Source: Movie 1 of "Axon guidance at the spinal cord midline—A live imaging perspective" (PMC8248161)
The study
The authors culture the intact spinal cord of chicken embryos and film axons of dI1 neurons, a dorsal interneuron population, at the floor plate (FP), the structure at the ventral midline.

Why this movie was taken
It is part of the basic description of the culture method; no gene is knocked down. One side of the cord was electroporated in ovo at stage HH17-18; the cord was dissected at HH22 and imaged from its ventral side (spinning disk, 20x). Three panels, stacked, show the same field as maximum projections: top, magenta, membrane-bound tdTomato under the Math1 enhancer (dI1 neurons and their axons); middle, green, membrane-bound EGFP under the β-actin promoter (axons and cells of the electroporated side in general); bottom, brightfield. White dashed marks indicate the FP boundaries, the magenta dashed mark the midline. Rostral is up. One z-stack every 15 min for 24 h; clock in hours. Scale bar 50 µm.

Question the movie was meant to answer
How do labelled dI1 axons behave in and around the floor plate over 24 h in this culture, and does the tissue stay stable?

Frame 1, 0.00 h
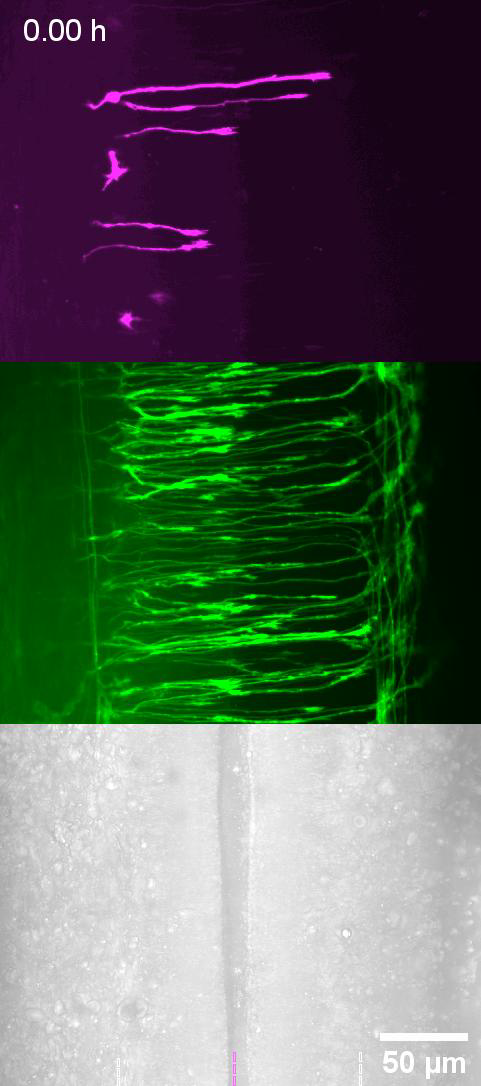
The floor plate is the ventral midline choice point for dI1 axons. These dorsal interneurons send axons down to it. Each growth cone enters, crosses the midline, leaves on the far side and normally turns rostrally. In other work, attractive cues such as netrin and Shh, with adhesion between axonal and floor-plate molecules, promote entry. Slit repulsion then helps expel the axon, and Shh and Wnt gradients guide the turn. With only one side electroporated, labelled axons travel in one direction, so each position reads as a stage of the journey. The movie will test whether this journey continues normally in the cultured cord for a day.

At the start, few Math1-tdTomato dI1 axons are in transit. Three have growth cones at or just short of the midline, two have passed it without reaching the exit border, and compact growth cones or cell fragments sit at the entry border. The β-actin-EGFP population, which includes other neuron types, is further ahead: parallel axons span the floor plate, many with thickened, probably growth-cone, segments around the midline, and others curve into longitudinal tracts at the exit border. The dI1 axons are therefore probably an early wave. Brightfield shows intact tissue with a straight midline.

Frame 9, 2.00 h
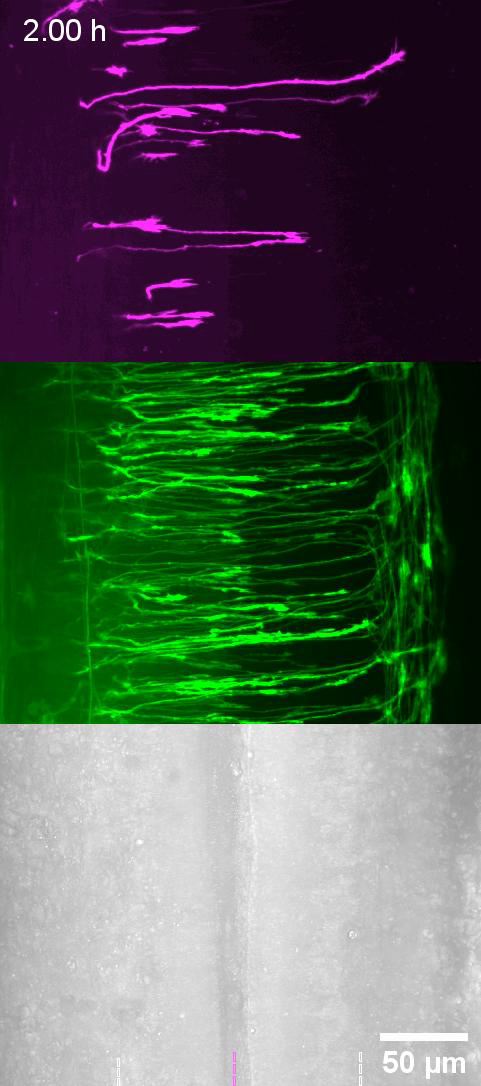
The dI1 growth cones keep crossing, and the leading one makes the exit decision. It reaches the exit border quickly, barely advances from about 0.25 to 1.25 h, then elongates rostrally by 2 h. The pause probably reflects growth-cone reorganisation while it reads exit and turning cues. The second axon is now at the border with a splayed tip. The three that began near the midline have all crossed it, advancing about 35 to 60 µm (roughly 20 to 30 µm/h).

The compact structures at the entry border prove to be growth cones, not fragments. One splays there for about an hour, moves rostrally, then bends inward, leaving a hooked shaft. Several others enter, one beside an older axon, perhaps using it as a substrate.

The β-actin-EGFP array stays ordered, and brightfield shows an intact midline. So far, culture supports entry, crossing and at least one rostral turn.

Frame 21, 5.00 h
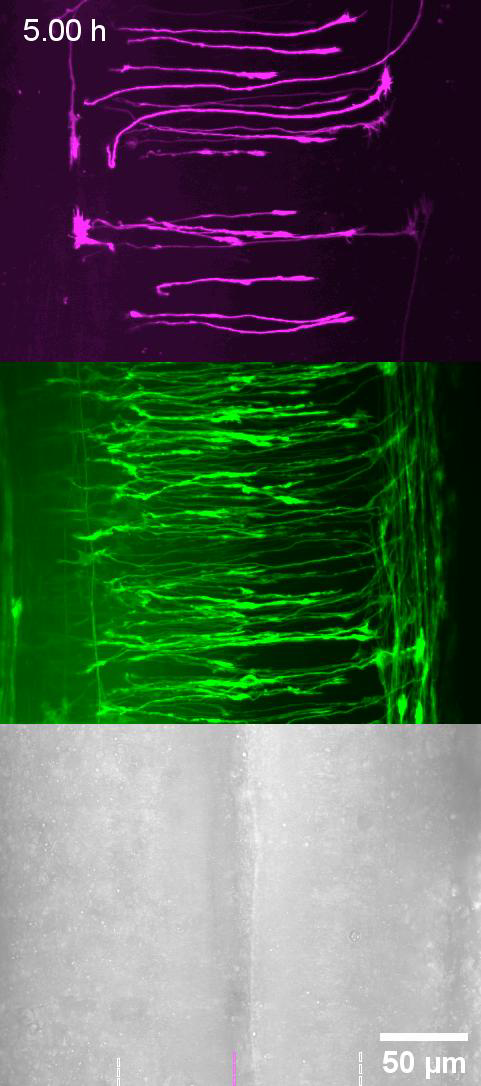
The dI1 axons are crossing as a staggered cohort, and their growth cones change shape at the guidance borders. Inside the floor plate most tips stay slender and advance steadily: the hooked axon goes from the midline to the exit border, about 30 µm/h, and the most caudal pair keeps nearly the same pace. At the exit border, arriving tips splay, probably sampling turning cues. The leading axon has grown rostrally out of view, apparently followed by the second, and the hooked axon's tip now points rostrally.

Another dI1 growth cone enters from the caudal edge on the exit side at about 3.5 h and climbs rostrally at roughly 45 µm/h, evidence that post-crossing growth is sustained.

On the entry side, one growth cone travels caudally outside the floor plate, perhaps following longitudinal EGFP axons. Another edges just inside the border by about 4 h, then turns away: it swells into a large, spiky cone at 4.5 h, its lateral side takes over, and by 5 h it sits nearly 30 µm further out with only a thin shaft left at the border. It has contacted the floor plate without committing to cross, as an axon insensitive to entry cues, or already repelled, might do. The EGFP array and midline remain intact.

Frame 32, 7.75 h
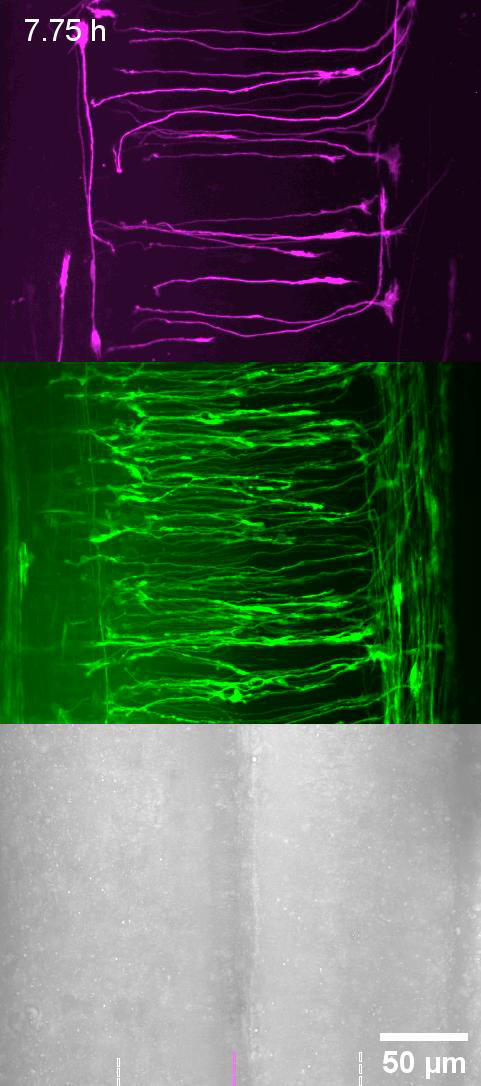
The dI1 axons now show a second behaviour: some grow longitudinally beside the entry border without crossing. The large spiky growth cone that turned away from the border grows rostrally on its own side at about 40 µm/h, leaving a bent shaft that records its contact with the floor-plate edge. The caudally growing cone meets it, passes along nearly the same path by about 6.5 h, and continues at about 50 µm/h. A third, more lateral cone climbs from the caudal edge. The rostral growers may be ipsilateral dI1 axons, a known subtype that projects rostrally in chick (PMC2704203); the caudal grower could be misrouted.

Crossing continues. A new axon enters and almost reaches the midline, while the hooked axon completes its rostral turn. The caudal pair reaches the exit border by about 6 h and splays; one then sends a shaft rostrally while another tip remains spread. This repeats the pause-then-turn sequence, consistent with local reading of exit and turning cues.

The EGFP array and brightfield midline remain ordered.

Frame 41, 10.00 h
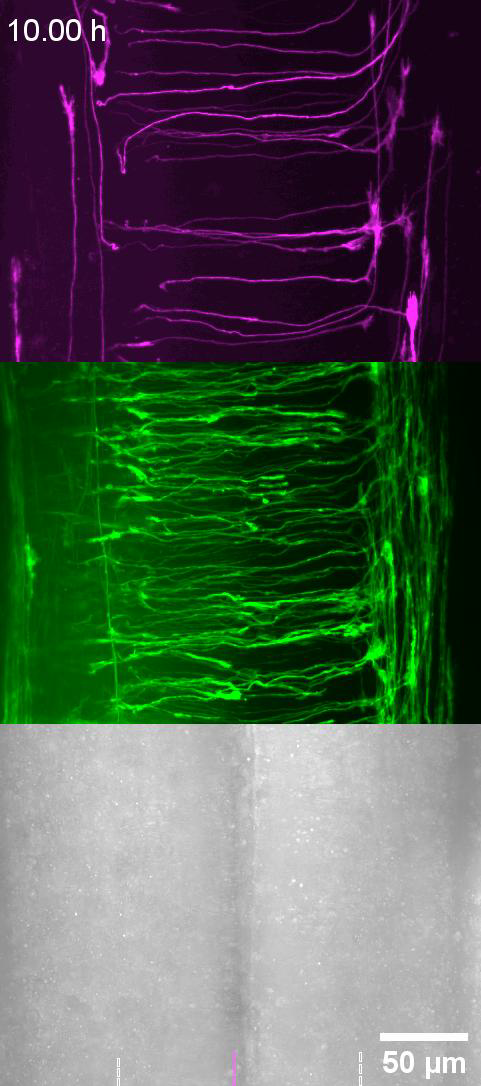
The dI1 cohort is now mostly leaving the floor plate, and one axon shows the exit decision compactly. Its slender growth cone reaches the exit border by 9 h, splays and sends a rostral process; by 10 h the shaft bends sharply rostrally along an earlier axon, perhaps using it as a substrate. The late entrant crosses at nearly 40 µm/h and spreads at the same border, whereas a neighbour slows before reaching it. Exit cues are therefore probably not read identically by every axon.

One spread tip of the caudal pair instead extends laterally into the longitudinal zone, so leaving the floor plate need not be followed at once by a turn. Several growth cones climb there from the caudal edge, one at about 70 µm/h, faster than crossing.

Ipsilateral growth also continues: the lateral cone climbs at about 40 µm/h. A second cone descends beside the entry border at about 30 µm/h until 9.5 h, then stops and broadens. Since dI1 axons mainly project rostrally in other work (PMC2704203), these caudal excursions may be errors, and this one has already stalled.

The EGFP array and midline remain ordered.

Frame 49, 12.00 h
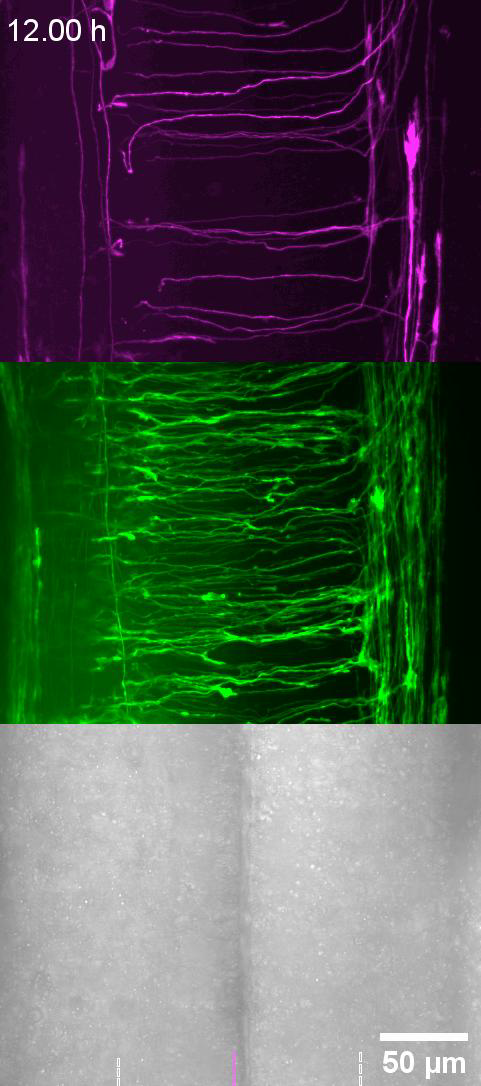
The dI1 system is shifting toward longitudinal growth after crossing, where growth cones keep moving instead of pausing. In the tract beyond the exit border, one large cone climbs about 90 µm, roughly 45 µm/h. It broadens at 11 to 11.25 h where it meets the spread lateral tip of one of the first axons to cross, probably through contact, then continues compact. Two more follow from the caudal edge, one at roughly 60 µm/h. Successive cones on parallel paths suggest that earlier axons provide substrate, with a rostral bias probably from Shh and Wnt gradients.

At the border, the axon that had just turned keeps growing rostrally. The neighbour that slowed short of it arrives by about 11 h and appears to turn, so it was delayed rather than unresponsive. Two newer entrants advance, one past the midline at about 30 µm/h, the other more slowly.

Beside the entry border, the stalled descending axon forms a tight U: from 10.25 h it sends a limb back rostrally, but that limb has largely gone by 12 h. From 10.75 h another process rises rostrally from the axon's shoulder, apparently its own branch. The axon seems to be trying out a rostral course.

The EGFP array stays ordered but has begun to narrow, by about a tenth, around a straight midline.

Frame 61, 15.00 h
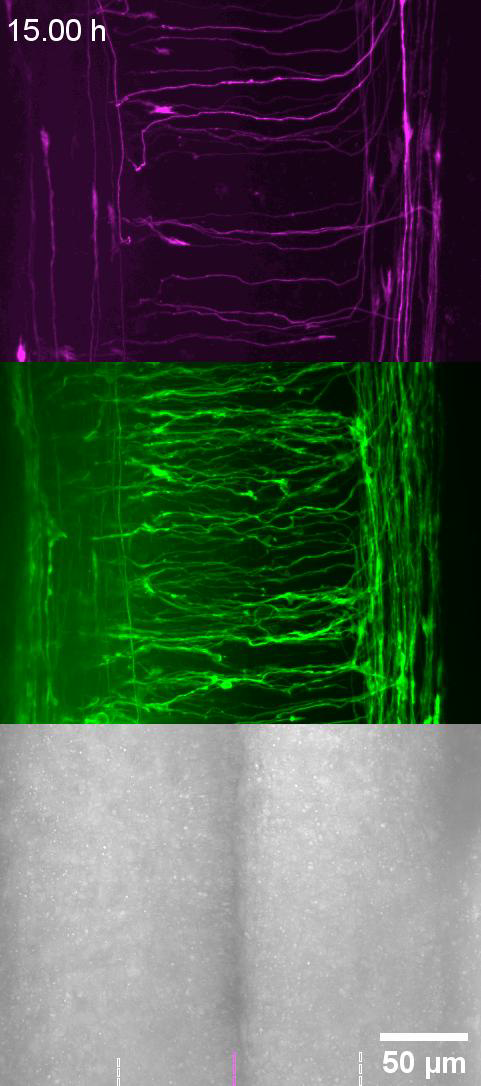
The dI1 axons keep extending rostrally in tracts on both sides, while one wrongly directed process is withdrawn. The U-shaped axon beside the entry border loses its caudal limb: by 13 h the end is free, and it draws back about 30 µm by 13.75 h. What remains is a transverse shaft that bends rostrally where the other process had risen from its shoulder. This looks like correction of a caudal error by keeping a rostral branch, although the rostral limb could be a second axon lying against it. A lateral cone nearby climbs at about 45 µm/h and others appear, so ipsilateral growth is now mainly rostral.

On the exit side, the large cone grows out of view by about 13.5 h. Another follows its shaft at roughly 65 µm/h, strengthening the case that earlier axons provide substrate.

A growth cone that had lingered at the entry border moves inward after about 13.5 h, and a second enters more caudally. Both swell and advance slowly beside older axons, perhaps while adhesion and entry cues are being integrated. The slower earlier entrant crosses the midline at about 20–25 µm/h and nears exit, so crossing remains possible after 15 h.

Several EGFP axons look wavier, and the crossing array has narrowed by nearly a fifth, suggesting tissue contraction that slackens them; its order and the midline persist.

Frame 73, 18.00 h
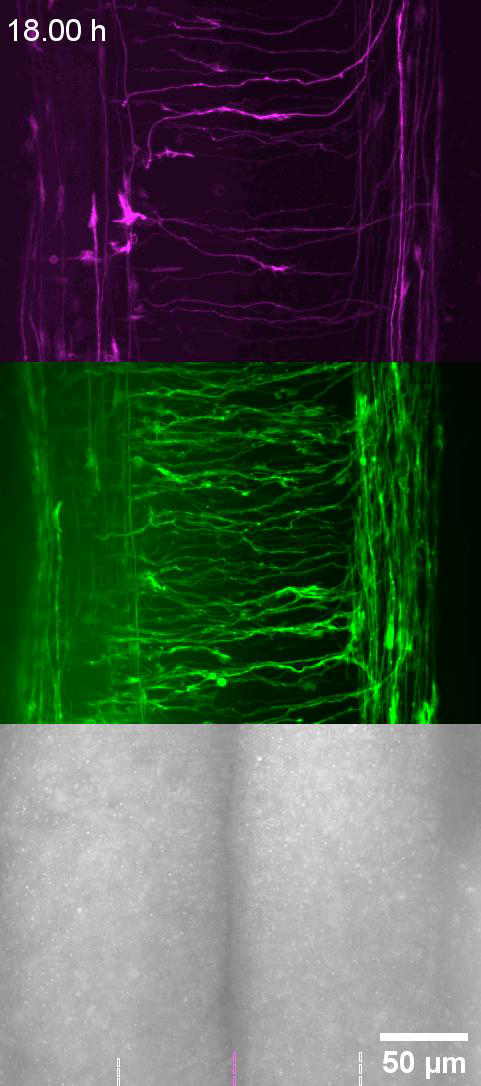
The dI1 axons keep entering the floor plate, and a late wave is gathering at the entry border. The two slow entrants barely advance until about 16.5 h, then both cross the midline by 18 h, the caudal one briefly at about 40 µm/h. Their long delay was therefore temporary, perhaps ending as adhesion and guidance responses adjusted. From about 17 h, a spiky growth cone enters near the bent shaft.

Another cone sits at the border from about 15.5 h and edges inward by less than 10 µm, probably sampling entry cues. An ipsilateral cone climbing along the floor-plate edge reaches and overlaps it at 17.25–18 h, so part of its broad, splayed outline is a second cell's. By 18 h the held cone itself pushes a process rostrally, possibly prompted by that contact. A more lateral axon approaches transversely, so dI1 axons are still arriving. Beside them, another ipsilateral cone climbs quickly until 16.5 h, then slows near this cluster, possibly also through contact.

Across the floor plate, one leading cone climbs rostrally at about 65 µm/h. Some EGFP growth cones inside the floor plate hardly advance, and rounded bodies persist, suggesting local stalling or damage. The array has narrowed by almost a quarter since the start, but its order and the midline persist.

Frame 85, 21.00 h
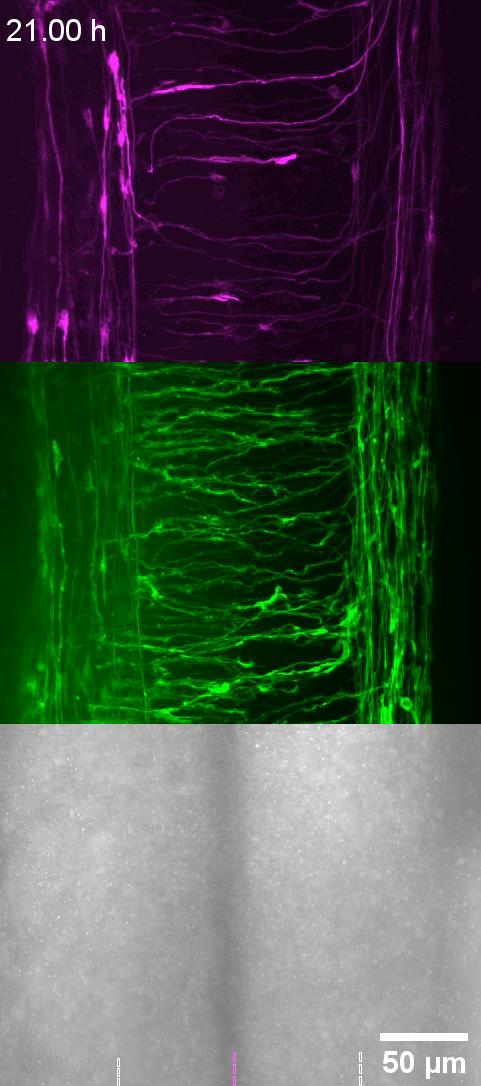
The dI1 axons at the entry border now separate into two routes. The growth cone held at the border completes a rostral turn by 18.5 h and climbs about 90 µm beside the floor plate by 21 h, roughly 30 µm/h. Its shaft keeps a bend reaching to the floor-plate edge, as the first spiky cone's did, so some ipsilateral axons apparently contact the floor plate before turning away from it. A more lateral cone climbs faster, about 60–70 µm/h, and others follow.

Crossing continues. The two formerly slow entrants reach the exit zone by about 19–20 h. The spiky cone slows near the midline and splits into two arms at 19.75–20 h; these resolve into one leading tip by 20.75 h, and it then advances at nearly 40 µm/h. Other recordings in this study also describe dI1 growth cones splitting transiently inside the floor plate, probably as the two halves explore on either side of an obstacle before one wins. New cones enter along older axons, one nearing the midline.

Among EGFP axons, one thickened ending short of the exit border shortens into a branched clump and retreats about 20 µm, while nearby fibres become wavier. This suggests local retraction or stress, but the array and midline persist.

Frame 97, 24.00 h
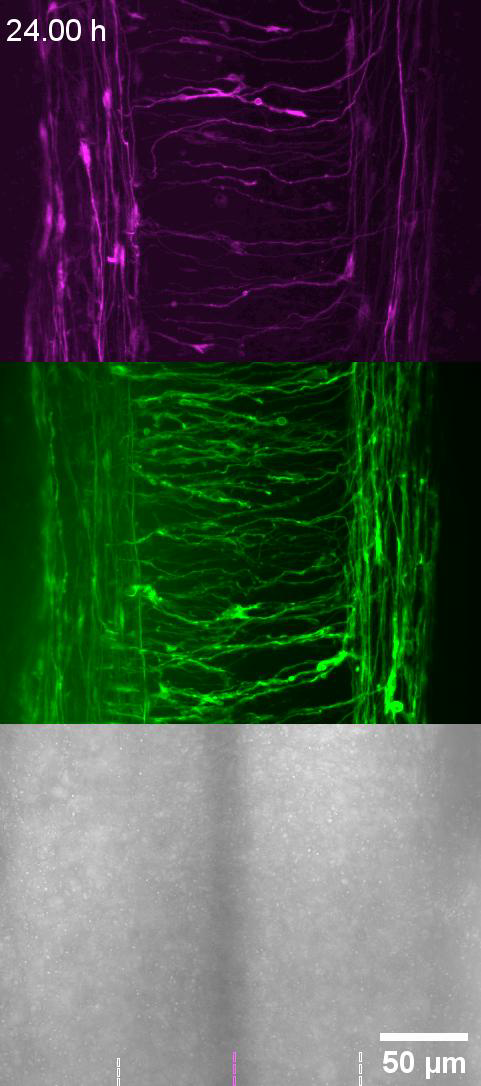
The dI1 axons are still completing the whole journey at 24 h. The spiky growth cone crawls until about 21.5 h, advances at roughly 30 µm/h to the exit border by 22.5 h, then apparently grows rostrally along it at 45–50 µm/h with little pause, so a long stop is not obligatory for turning. A more caudal cone creeps past the midline until 22 h, then speeds up and is splayed at the exit by 24 h. A rostral one slows and branches just past the midline before advancing at about 35 µm/h. Guidance cues therefore probably still act, while each axon responds on its own schedule.

Beside the entry border, many more dI1 cones climb, thickening the ipsilateral tract.

Some EGFP axons fare worse. A rostrally turned segment at the exit border disappears by 23.5 h, leaving a swollen end on a beaded shaft, probably retraction or early degeneration. The branched clump retreats nearly 20 µm further. These losses look local: the crossing array and midline persist.

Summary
DI1 axons use the floor plate as an intermediate target. In other work, attractive cues and adhesion promote entry, Slit helps expel axons, and Shh and Wnt gradients bias the rostral turn. At 0 h, three dI1 growth cones were at or near the midline and two beyond it. Between 0.25 and 2 h the leader paused at the exit border and then grew rostrally, and others reached the border by about 5–6 h. Crossing usually ran at 20–40 µm/h with slender tips, although some cones stalled or split briefly inside. Many tips splayed at exit, though one turned with little pause around 22.5 h. By 12 h, post-crossing growth cones were climbing longitudinal tracts at about 45–70 µm/h, often along earlier axons.

From 5 h, other dI1 axons extended longitudinally beside the entry border; two of them touched the floor-plate edge before turning away. Two grew caudally at first. One left the field and the other lost its caudal limb by retraction at 13–13.75 h. Rostral growth predominated later and thickened this tract by 24 h. Crossing continued throughout, with some growth cones delayed for hours. The EGFP array stayed ordered but became wavier and about a quarter narrower, with local retraction after 18 h.

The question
The movie answers the descriptive question clearly for dI1 behaviour and partly for tissue stability. dI1 axons enter, cross, exit and turn rostrally, while others extend without crossing in this field. The 0, 2 and 5 h frames show crossing and the first turns, 12 h shows both longitudinal routes, and 18 and 24 h show continuing entry, crossing and exit. The midline remains straight and the commissural array ordered, so the tissue supports guided growth for a day. Stability is not perfect: the array narrows substantially, mostly after about 8 h, and some EGFP axons retract. One cord without an in ovo comparison cannot establish normal speed, nor can these labels identify the guidance cues.

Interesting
1. The longitudinal dI1 axons beside the entry border are probably the known ipsilateral subtype, which projects rostrally in chick (PMC2704203). I am fairly confident that they do not cross here, but they could cross rostrally, beyond the field. The caudal growers may be errors, and the retraction of one, leaving a rostrally bent shaft, looks like correction. A companion recording also contains an axon growing caudally there, so such excursions are not unique to this cord. Subtype-specific labelling, wider-field tracking and in ovo tracing would test this.

2. Growth often appears faster in longitudinal tracts than inside the floor plate. Earlier axons may provide a good substrate, or leaving the floor plate may change growth-cone adhesion or signalling. I am moderately sure of the difference but not of its cause. Tracking many axons, then removing pioneers or blocking adhesion molecules, would separate these explanations.

3. The crossing array, from the first longitudinal fibre on the entry side to the inner edge of the exit tract, narrows by about a quarter while its axons become wavy, and a few EGFP axons retract. The brightfield texture also shifts inward on both sides, though less, so tissue contraction probably slackens axons; axons added along the tract's inner edge may contribute. Retraction could reflect light damage, culture stress or normal pruning. I am sure of the narrowing, less of any link. Floor-plate membrane labelling, reduced illumination, death markers and age-matched in ovo cords would help.

